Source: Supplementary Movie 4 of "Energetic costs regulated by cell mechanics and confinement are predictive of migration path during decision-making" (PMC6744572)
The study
The authors mould Y-shaped microtracks into 3D collagen gels. A 15 µm wide feeder track splits into a 12 µm and a 7 µm wide branch. They film MDA-MB-231 human breast cancer cells moving through them, and ask how cell energy state, cell and matrix stiffness and confinement relate to the path taken.

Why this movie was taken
It follows energy state in a single cell as it moves from the feeder track through the bifurcation into a branch. Cells express PercevalHR, a ratiometric ATP:ADP sensor, and pHRed, used to correct for pH. The normalized PercevalHR ratio is shown as a heatmap from purple (low ATP:ADP) to yellow (high). Single panel; confocal fluorescence; the collagen walls are not shown, and which side each branch lies on is not labelled. No drug treatment is stated. One image every 10 min; printed clock in h:min, from 00:40 to 02:00. Scale bar 20 µm.

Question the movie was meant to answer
Does the intracellular ATP:ADP ratio change as a cell moves through a bifurcation into a branch, and if so, when and where in the cell?

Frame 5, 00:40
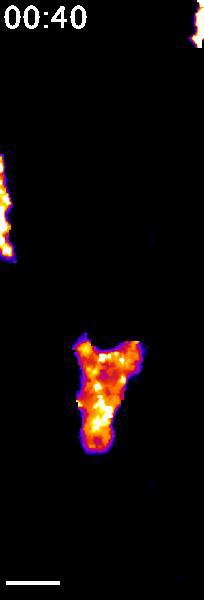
This MDA-MB-231 cell sits at the fork of its collagen track and is probably sampling both branches before committing to one. Its rounded rear, about 12 µm across, still fills much of the feeder track, while its front has split into two short protrusions with a concave edge between them, presumably spanning the collagen wedge that divides the branches.

A migrating cell spends ATP on actin turnover, on myosin II contractility, and on ion pumping and biosynthesis; glycolysis and mitochondria restore it. Squeezing into a narrow branch should add the cost of deforming the cell body and nucleus and pushing on the walls. PercevalHR reports the resulting balance: its ratio rises when ATP supply outpaces use and falls when use wins, so it measures neither production nor consumption alone.

At the fork the ratio is intermediate to high but patchy. The highest patches lie in the rear half and just behind the concave front, with a lower zone between them that might be the nuclear region. The two protrusions have similar ratios, so neither is energetically favoured yet. The low rim probably reflects weak signal at thin edges. This is the baseline against which branch entry can be judged; parts of other cells at the margins also read high.

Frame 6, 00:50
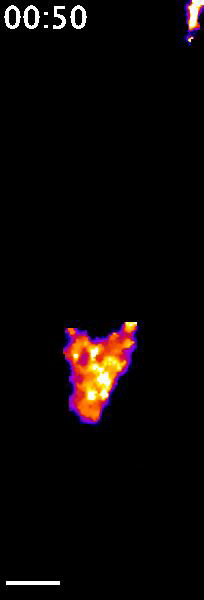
The cell is drawing its rear up into the fork faster than its front advances. The rear edge has moved about 11 µm up the feeder track, while the two protrusions have gained only about 2 and 7 µm and the concave edge between them about 3 µm. The cell has therefore shortened from roughly 45 to 38 µm and become a wedge, broad at the fork. Actomyosin contraction with release of rear adhesions probably drives this, pushing cytoplasm against the divide. Both protrusions persist, so the cell has not committed; the one that gained more may be starting to lead.

The ATP:ADP ratio shows no clear overall change. The highest patches travelled forward with the cell body, leaving an intermediate rear tip, so they probably belong to the cytoplasm rather than to a place in the track. ATP supply seems to be keeping pace with this retraction. The earlier low zone has broken into smaller patches, which weakens its reading as the nucleus.

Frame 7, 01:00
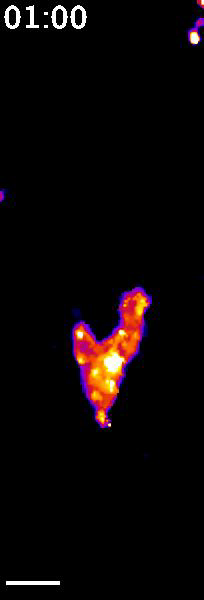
The cell is now polarizing into one branch. One protrusion has extended about 13 µm while its rival gained only about 2 µm, and the cell has lengthened from roughly 38 to 52 µm. The favoured arm lies on the side of the 7 µm branch, so the cell is leaning toward the tighter path although the 12 µm one is open to it. The rear barely moved but narrowed to a thin tail, so the cell has switched from pulling up its rear to extending its front, probably by actin-driven protrusion with cytoplasm flowing in from behind while the tail stays adhered. The shorter arm persists and the cell body is still at the fork, so this is a bias, not yet a commitment. Both tips ended in straight, probably clipped edges at 00:50, so some of this growth may be older.

The highest ATP:ADP now forms one larger patch in the cell body near the base of the leading arm. That arm is mostly intermediate, with a higher strip near its tip, so fast extension is not matched by an arm-wide rise. Local use may offset supply there, but the ratio cannot separate them.

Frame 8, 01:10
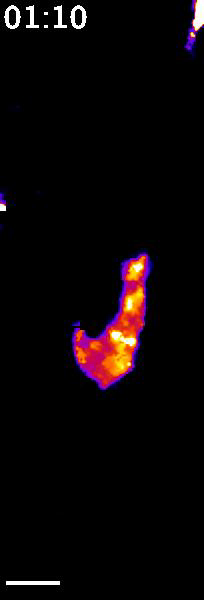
The cell is now moving its whole length into the favoured branch. The leading arm advanced about 13 µm and the rear about 14 µm, so length stayed near 50 µm. The tail that held at 01:00 has let go and been absorbed into a blunt rear, probably through adhesion release and actomyosin contraction, which could also push cytoplasm forward. Most of the cell body still sits at the fork and the losing arm remains, so commitment is strong but incomplete. That arm's tip looks cut off straight, so its retraction cannot be judged.

The ATP:ADP ratio has become lopsided. It fell to intermediate or low across the losing arm and its side of the body, while the leading side stays higher, and new high patches line the previously intermediate leading arm. Energy state now aligns with direction, perhaps because mitochondria moved in or local supply outpaces use. The large body patch has shrunk and shifted forward, and the cell-wide ratio is slightly lower than at 01:00 and about an eighth below its level at 00:50. This is therefore redistribution with a small net fall, as if use modestly outran supply while the cell polarized.

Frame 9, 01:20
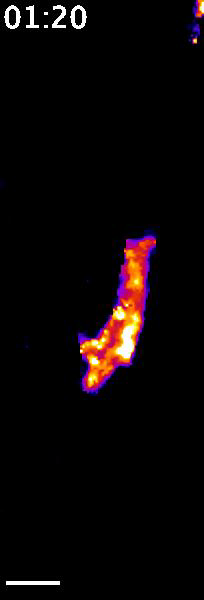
The cell is now feeding its body into the favoured branch and giving up the other. The broad wedge at the fork has narrowed into a slanting column, and the losing arm is down to a short stub, though its straight, probably clipped end hides how far it retracted. The front gained at least 6 µm (its tip also looks clipped), while the rear barely advanced and was drawn into a tail, so the cell is stretching again. Renewed rear adhesion with cytoplasm moving forward would explain this.

The ATP:ADP ratio has recovered through the body. A large patch of very high ratio lies along its outer side near the base of the leading arm, and the stub and tail, low to intermediate before, now carry high patches. The front is mostly intermediate. Averaged over the cell, the rise is about a tenth and only restores the level seen at the fork at 00:40 and 00:50, so it is not an energy surplus specific to branch entry. Increased production or reduced demand could cause it; small patches at thin edges are less reliable. Apart from the outer patch, the two sides are again similar, so the lopsided pattern at 01:10 was transient, weakening its link to direction.

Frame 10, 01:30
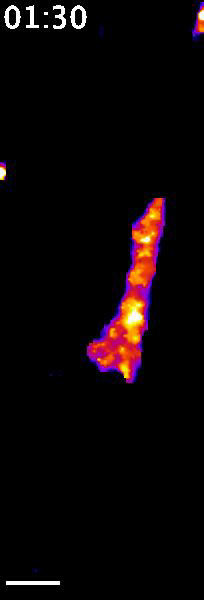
The cell now has most of its length in the favoured branch and is still extending. Its front gained about 14 µm, though part may be older growth hidden by the clipped 01:20 tip. The losing arm and old tail have been drawn into one short, blunt lobe whose rounded end is now visible, so that side is retracting, probably by adhesion release and actomyosin contraction. A new point projects about 7 µm rearward from the opposite side of the body, where no tail lay before. It may be a new rear anchor or a brief rearward protrusion, so the rear is reorganizing more than advancing.

The ATP:ADP ratio has fallen back across the cell by about a tenth, cancelling the recovery at 01:20. The very high patch has about half its former area and lies about 9 µm further forward, consistent with cytoplasm moving into the branch. The rear lobe has fallen back to intermediate, while the leading arm rose slightly and gained some high patches, so the higher ratio now lies mainly in the arm and central body. Forward transport of energy-rich cytoplasm, greater local supply in the arm, or more use at the reorganizing rear could explain this.

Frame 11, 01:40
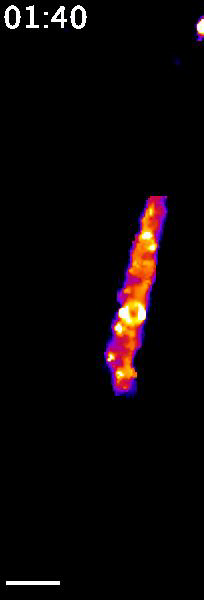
The cell has resolved its forked rear into a single blunt tail and now lies as one continuous column. The side lobe left from the losing arm has been pulled in by about 7 µm and merged with the body, so commitment now looks nearly complete, probably through adhesion release and cortical actomyosin contraction. The rear end itself sits about 5 µm further back, where the small point was. That point therefore probably marked the new rear, which is still trailing rather than being drawn forward. Front advance cannot be judged: the tip ends straight at almost the same place as at 01:30, so both tips may be clipped.

The highest ATP:ADP has grown into a ring about 10 µm across, at nearly the same position as the earlier patch, with a lower centre. Mitochondria or cytoplasm around an organelle could produce this, but the centre seems small for a whole nucleus, and a ratio artefact is possible. The leading arm is also more uniformly high, while the rear remains mixed, with small high spots. Supply appears to exceed use mainly in the mid-body and arm.

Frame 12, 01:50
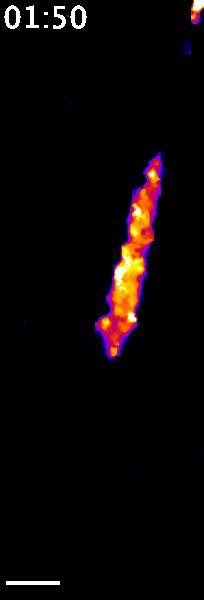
The cell is now moving as a unit along its chosen branch, with rear retraction finally matching front advance. The rear moved forward about 14 µm after trailing since 01:20, and the front gained up to about 16 µm, although the clipped 01:40 tip may hide earlier growth. Length therefore stayed near 75 µm. The blunt rear has become a tapering tail, consistent with adhesion release and actomyosin contraction while the last contacts still hold. A small lobe bulges from one flank just ahead of it, perhaps a lingering attachment or cortex pushed out by contraction. The front is now a narrow point.

The ATP:ADP ring has gone, so it was probably not a stable organelle outline. A broader high zone now fills the mid-body about 17 µm further on, so it has kept pace with the cell. High ratio also extends further back through the body, while the tail and tip stay mostly intermediate. Supply therefore probably keeps up with this faster rear movement, with the balance still most favourable centrally.

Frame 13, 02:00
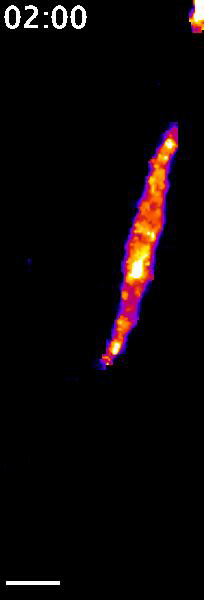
The cell is stretching again along its chosen branch instead of continuing to move as a unit. Its front advanced about 12–13 µm, while the visible rear tip lies about 5 µm further back, taking the length from roughly 77 to 95 µm. The tail has become long and thin, probably held by remaining adhesions, and the flank lobe has been smoothed into a streamlined column. If this thin tail was already there but too dim to see at 01:50, the rear had still drawn in by about 9 µm over the past 20 min.

High ATP:ADP has contracted to a compact core in the mid-body, close to where the earlier patch lay, so this time it did not travel with the front. The segment just behind fell to low or intermediate, so use probably exceeds supply there, or energy-rich cytoplasm moved forward. Small high spots remain near both ends. Overall, the cell has carried one high-ratio body zone from the fork into the branch. The cell-wide ratio went up and down by about a tenth between images and now sits close to its fork level, so branch entry brought neither a sustained rise nor an energy collapse.

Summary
An MDA-MB-231 cell chooses a path by probing both branches, extending one arm and withdrawing the other; by the movie's own description it enters the 7 µm branch. Actin-driven protrusion, adhesion release and actomyosin contraction probably do this work; PercevalHR reports only the balance between ATP supply and use. At 00:40 the cell straddled the fork with two short arms and a patchy, intermediate-to-high ratio. It drew up its rear by 00:50, then extended one arm about 13 µm by 01:00. At 01:10 the rear followed, and the ratio had dipped overall but stayed higher on the leading side. By 01:20 the losing arm was a stub and the ratio had recovered; it dipped again at 01:30. The rear lobes merged by 01:40, leaving one column with a high mid-body ring, which became a broad zone by 01:50 and a core by 02:00. From 01:00 to 02:00 the front gained about 62 µm and the rear about 22 µm, so the cell lengthened from 52 to about 95 µm.

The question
The movie answers partly. The ratio changes in place and fluctuates in time, but shows no sustained rise on entering the branch. Cell-wide values were highest in the fork (00:40, 00:50), about an eighth lower at 01:10, then alternately higher and lower by about a tenth, ending near the fork level. One large high-ratio zone was already in the body at 00:40 and was carried about 55 µm forward with it. Against the feeder track (00:00 to 00:30), the ratio averaged about 9% higher in the fork and 8% higher late in entry (01:40 to 02:00), a difference no larger than single-image steps. In the companion movie of a cell taking the 12 µm branch, the ratio drifted below its feeder level instead. That contrast fits a report that confined microtracks raise ATP:ADP in these cells (PMC10729874), but it is one cell each. The movie cannot show whether supply or use changed; 10-min sampling and clipped edges limit timing.

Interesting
First, the cell took the tighter branch with a wider one open, so avoiding squeezing cost did not decide this choice. Its body narrowed only from about 12 µm in the feeder to about 9–10 µm in the branch, so the collagen walls may have yielded, or blur widens the cell. High confidence in the branch, low in the cause. Collagen reflectance imaging and scoring many cells would test it.

Second, the cell nearly doubled its length because its rear lagged its front. Slow adhesion release, or a nucleus resisting entry, could limit the rear. Lengthening is clear; the cause is a guess. Labelling nucleus, adhesions and myosin, then inhibiting ROCK, would separate these.

Third, the highest ratio stayed mostly in the body, while the tips were largely intermediate apart from small spots. Active mitochondria in MDA-MB-231 cells accumulate toward the front in 7 µm tracks (PMC10729874), so a central high zone does not simply mark where mitochondria should be; heavy use at the ends could lower the ratio there, but thickness or ratio artefacts are possible. Moderate confidence in the pattern, low in the cause. Co-imaging mitochondria and a nucleotide-insensitive control sensor, with oligomycin or glycolysis inhibition, would test it.

